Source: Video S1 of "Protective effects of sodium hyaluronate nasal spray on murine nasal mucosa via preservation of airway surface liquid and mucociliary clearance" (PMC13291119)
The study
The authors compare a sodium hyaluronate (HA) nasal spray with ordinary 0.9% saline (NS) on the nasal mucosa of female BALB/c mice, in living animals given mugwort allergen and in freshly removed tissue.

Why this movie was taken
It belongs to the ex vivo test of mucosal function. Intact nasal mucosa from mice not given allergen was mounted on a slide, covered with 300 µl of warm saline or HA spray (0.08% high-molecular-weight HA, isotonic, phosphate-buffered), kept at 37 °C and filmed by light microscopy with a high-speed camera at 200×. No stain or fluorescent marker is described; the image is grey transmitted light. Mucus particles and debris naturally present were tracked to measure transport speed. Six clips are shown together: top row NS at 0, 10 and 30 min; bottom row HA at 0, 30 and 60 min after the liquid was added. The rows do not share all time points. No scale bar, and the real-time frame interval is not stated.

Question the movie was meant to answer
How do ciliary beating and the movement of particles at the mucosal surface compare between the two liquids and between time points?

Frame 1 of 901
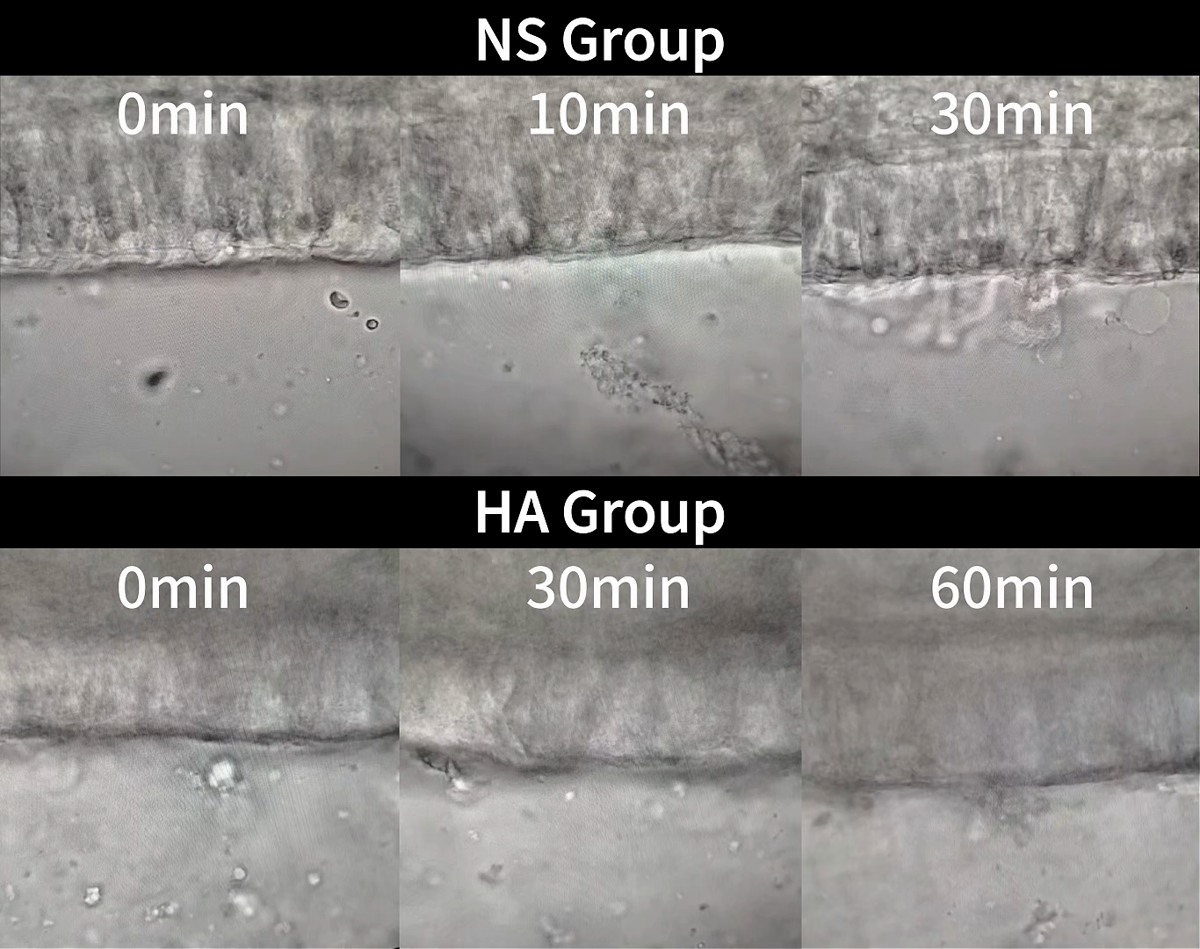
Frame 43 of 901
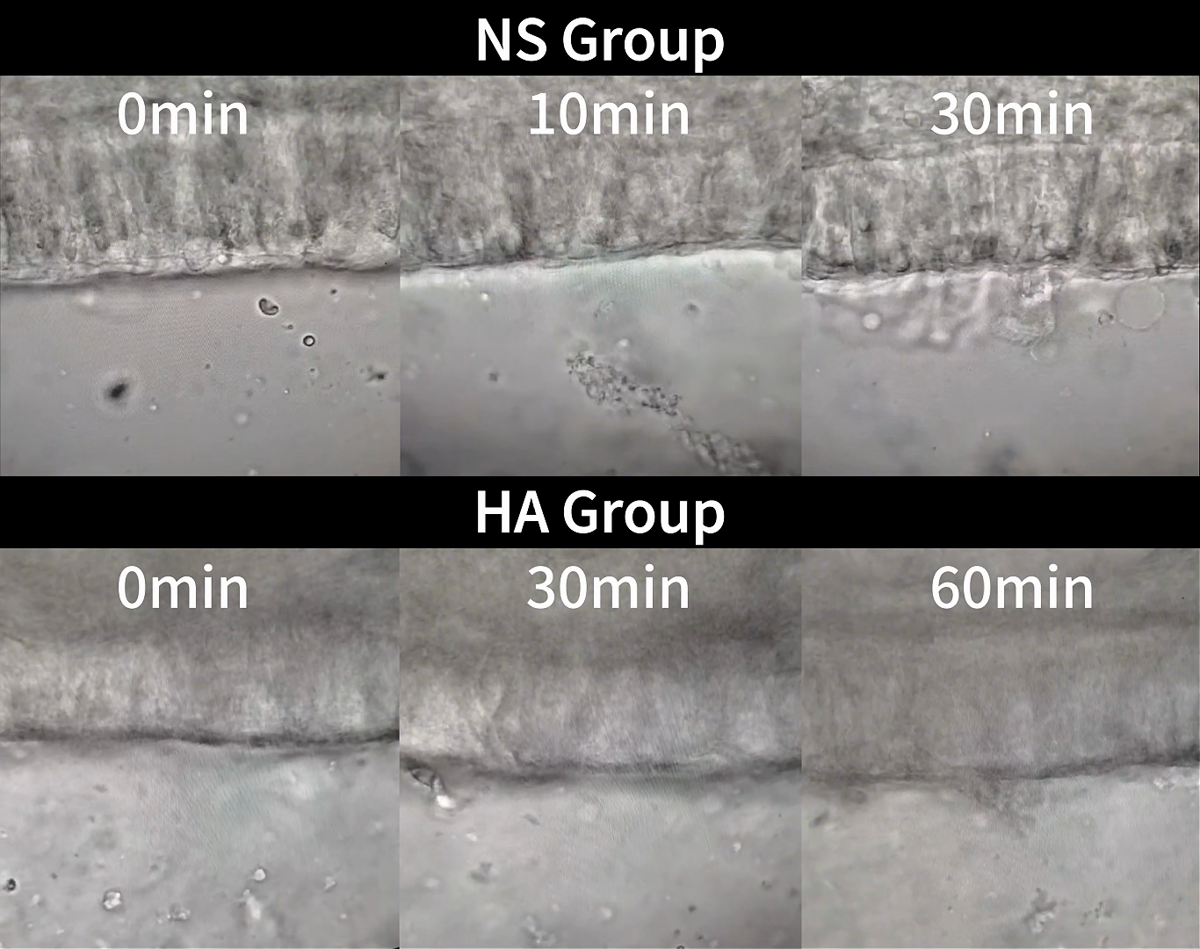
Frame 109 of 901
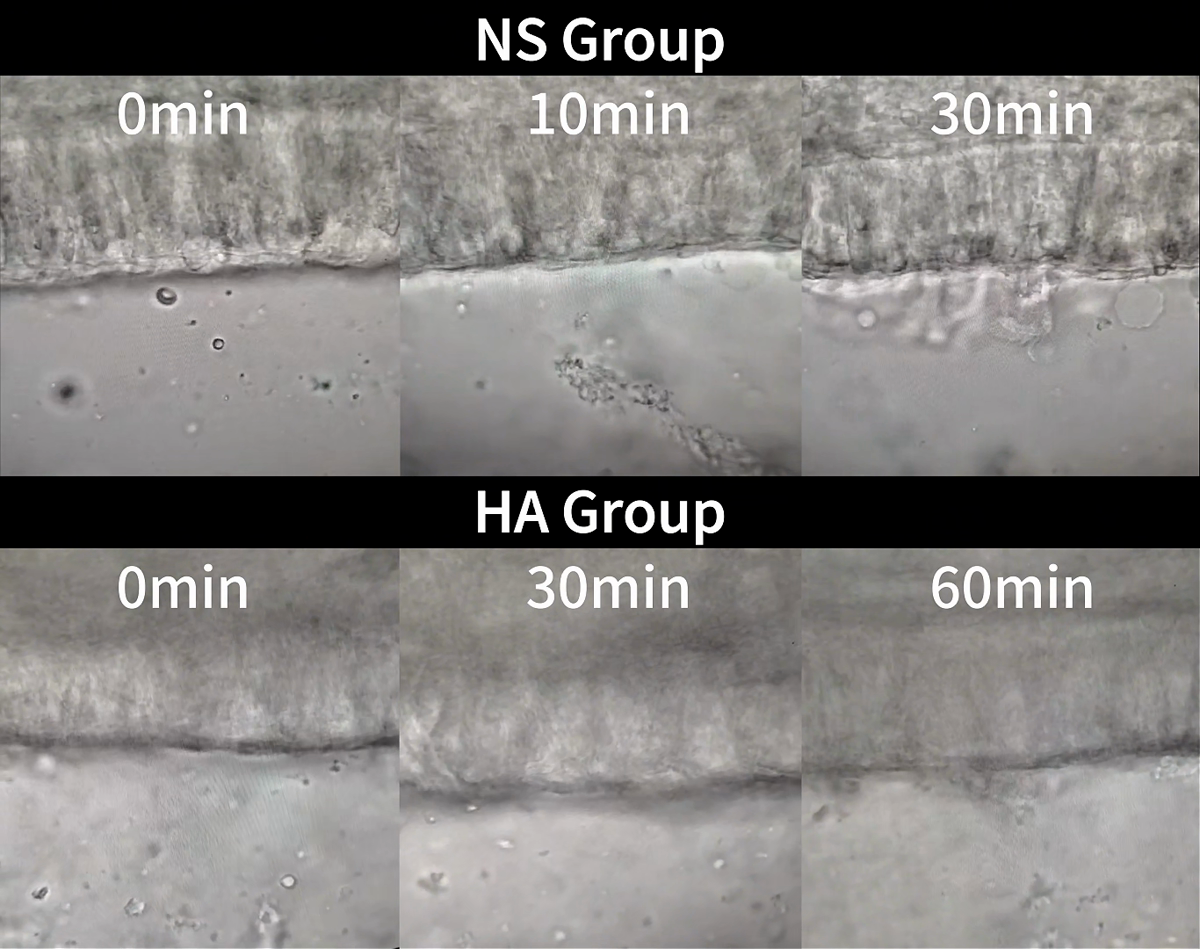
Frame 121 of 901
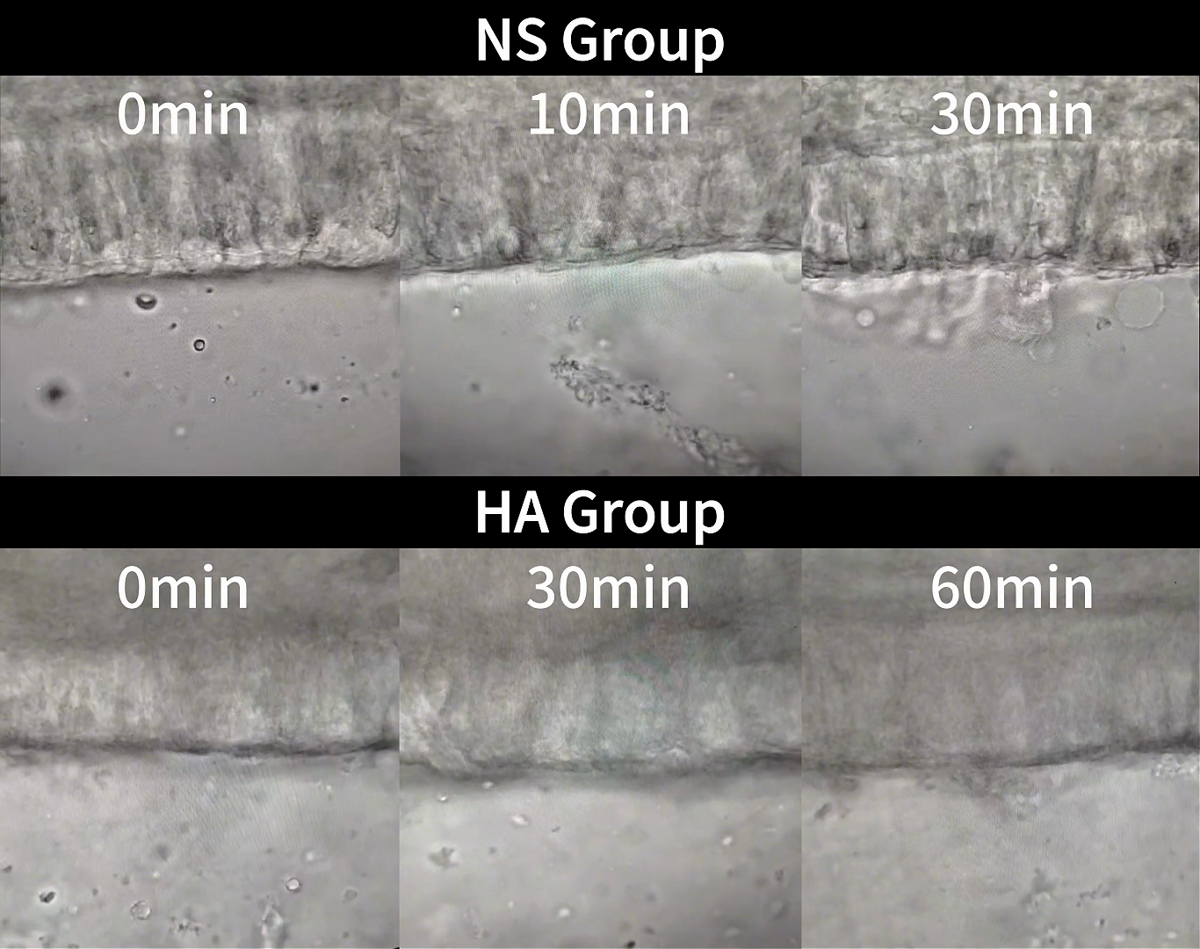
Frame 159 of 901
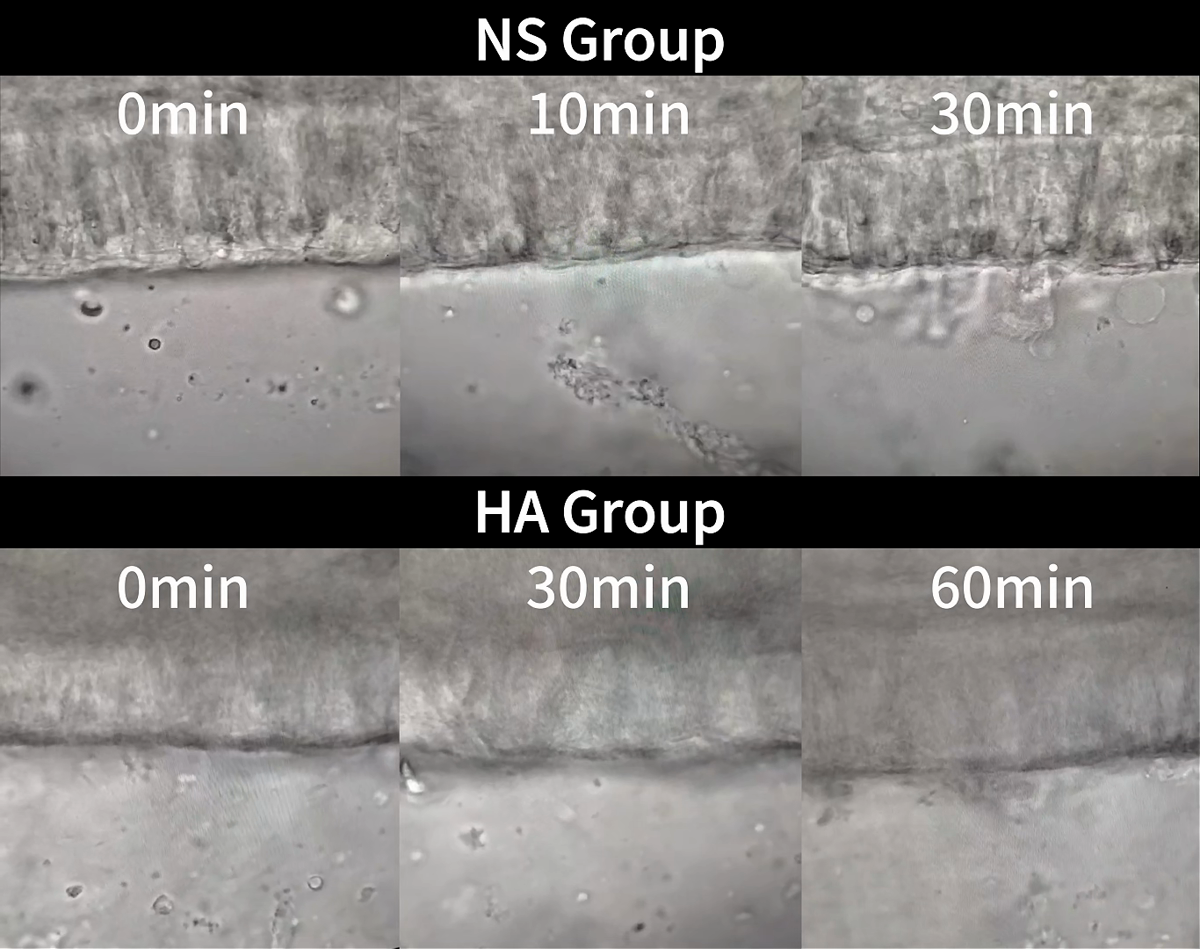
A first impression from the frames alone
Cilia still beat after 30 min in saline but move almost no liquid: activity and transport come apart. Seen: the border ripples rhythmically throughout (about 12-13 frames per cycle in the notes), while most free specks only creep past the bulges. Established: net flow needs an asymmetric stroke, sufficient amplitude and coordination between cells, as well as beating. Inference: the surviving beat may be low in amplitude, uncoordinated or confined to patches, or attached material may shield the liquid. Beat frequency alone would then overstate the remaining function. One faint, out-of-focus body that appears to slide faster (about frames 211-317) suggests that flow may survive at another depth or patch.

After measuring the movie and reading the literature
Cilia in saline beat slower, probably shorter
In the one clip filmed after 30 minutes in saline, nasal cilia still beat along the whole border but about 2.4 times more slowly and with an apparently smaller swing than in the fresh clip, which accounts for much, but near the border not all, of the loss of liquid movement.

The first reader saw correctly. In the one saline 30 min clip the apical border beats in 12 of 12 stretches, with a period of 11.6 frames and 23 times the power of tissue just above, and in 9 of 9 time chunks. Camera shake lacks that period. The liquid creeps: specks in open liquid move 0.17 of the fresh-clip speed, 40 of 42 in the original direction; near the border, 0.06. The faint, faster body is real, at 0.58 px/frame beside the border, with two brief companions.

What changes is the reading. Activity did not persist intact while transport vanished. Beat frequency is 0.41 of that in the fresh clip; the HA row declines too, later. The apparent stroke is also smaller: 0.29-0.49 across 24 settings and still reduced where few specks pass and after unequal blurring (0.29-0.58). This is weaker evidence than the frequency: under heavy blur only 2 of 9 chunks fall below the fresh range, and brightness fluctuation shows no reduction.

Does a slower, smaller beat explain the flow? Only in part. Stroke times frequency predicts the open-liquid speed in 3 of 4 later clips, but fails for HA at 30 min (0.90 predicted, 0.27 seen), and near the border it overpredicts in 4 of 4. In saline at 30 min the near-border shortfall is about 2.5-fold. Shielding by the attached bulges is a plausible cause there, but saline at 10 min also falls short without such a row. Lost coordination cannot be judged: coherence is short in 6 of 6 clips, fresh ones included. So activity and transport fall together, and transport falls further. The cause of either loss is untested.

Limits: one clip per condition, unknown specimen, scale and frame rate, and every second frame only. A decisive test would follow one field at a known frame rate, measuring stroke and added beads at several depths.

The source paper reports the transport decline in its text (below 1 um/s at 30 min) and says beat frequency was not measured; none of its four figures shows this experiment's measurements. The general idea is known: in mouse trachea in 0.9% saline, flow falls before frequency at body temperature, and after cold storage normal frequency can coexist with no flow; nasal polyps show slow transport at normal frequency. What is left is a new tissue and time course, and an unproven hint that the stroke shortens first.

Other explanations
1. Attached bulges shield or drag the near-border liquid (about 25% as main cause; a likely contributor). For: the extra near-border loss is largest in NS30 (0.06 against 0.17 in open liquid), where bulges sit; 74% of near tracks are stationary. Against: NS10 has no such row of bulges and is already at 0.24 in open liquid and 0.15 near the border; 3 near-border tracks in NS30 still run at about 0.6 px/frame.
2. Loss of coordination or beat direction (about 15%). For: the shortfall below stroke times frequency in 4 of 4 later clips near the border; in NS30 at 45-90 px only 66 of 103 movers go the original way. Against: 40 of 42 open-liquid movers keep direction. Border coherence is at chance beyond roughly 10 px in 6 of 6 clips, fresh ones included, so that test neither supports nor excludes it.
3. Different field, focus, specimen or playback speed (about 10%). Cannot be excluded with one clip per condition; unequal blur moves the stroke ratio within 0.29-0.58, but does not alter the frequency order in both rows.
4. Vibration, compression or passive motion (under 5%). Ripple is border-specific, varies locally and is absent from field shake. A narrow shared line at 0.11-0.12 cycles/frame in NS10 and NS30 is instrumental and distinct from the beat.

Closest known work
Nearest: PMC13564408 (opened), mouse trachea in 0.9% saline. At 37.5 C bead speed fell significantly by 1 h, beat frequency and motile-cell count by 2 h; after 6-12 h at 4 C the few remaining cells beat at normal frequency but dyskinetically and drove no meaningful flow. Same: in saline, beat frequency overstates transport. Left as new here: nasal mucosa, a 10-30 min course, beating in 12 of 12 border stretches, and an apparent stroke loss (no amplitude measure found in that paper's passages read), each in one clip.
PMC10827508 (opened): human nasal polyps, transport 7.4 against 14.6 um/s with unchanged frequency, attributed to planar polarity.
PMC5510807 (opened): nasal brushing cilia; bead speed depends strongly on distance from the border; model inputs include frequency, amplitude, wavelength and cilia density.
PMC11312401 (opened): isolated mouse cilia; raising pH 7 to 8 raised frequency 3 to 15 Hz and bend distance 0.6 to 1.5 um. A possible route, untested here.
PMC2654158 (opened): mouse trachea, frequency and particle speed rise together.

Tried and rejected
My first version said the product of stroke and frequency was roughly enough to explain the flow loss and left HA30 out of the comparison; the full table contradicts it near the border in 4 of 4 later clips, so the claim is narrowed. Border brightness fluctuation as an amplitude measure: contrast-dependent, and against a smaller stroke in NS30. Coherence along the border: at chance beyond roughly 10 px in 6 of 6 clips, uninformative. Counting all tracked features as specks in NS30: bulge texture mixed in, so movers were separated, which raises the ratio (near border 0.06 movers, 0.01 all tracks). HA30 registration jumps: late frames only. HA60 peak period is unsteady (10.7-16 over 4 chunks). First registration script failed on a library argument.

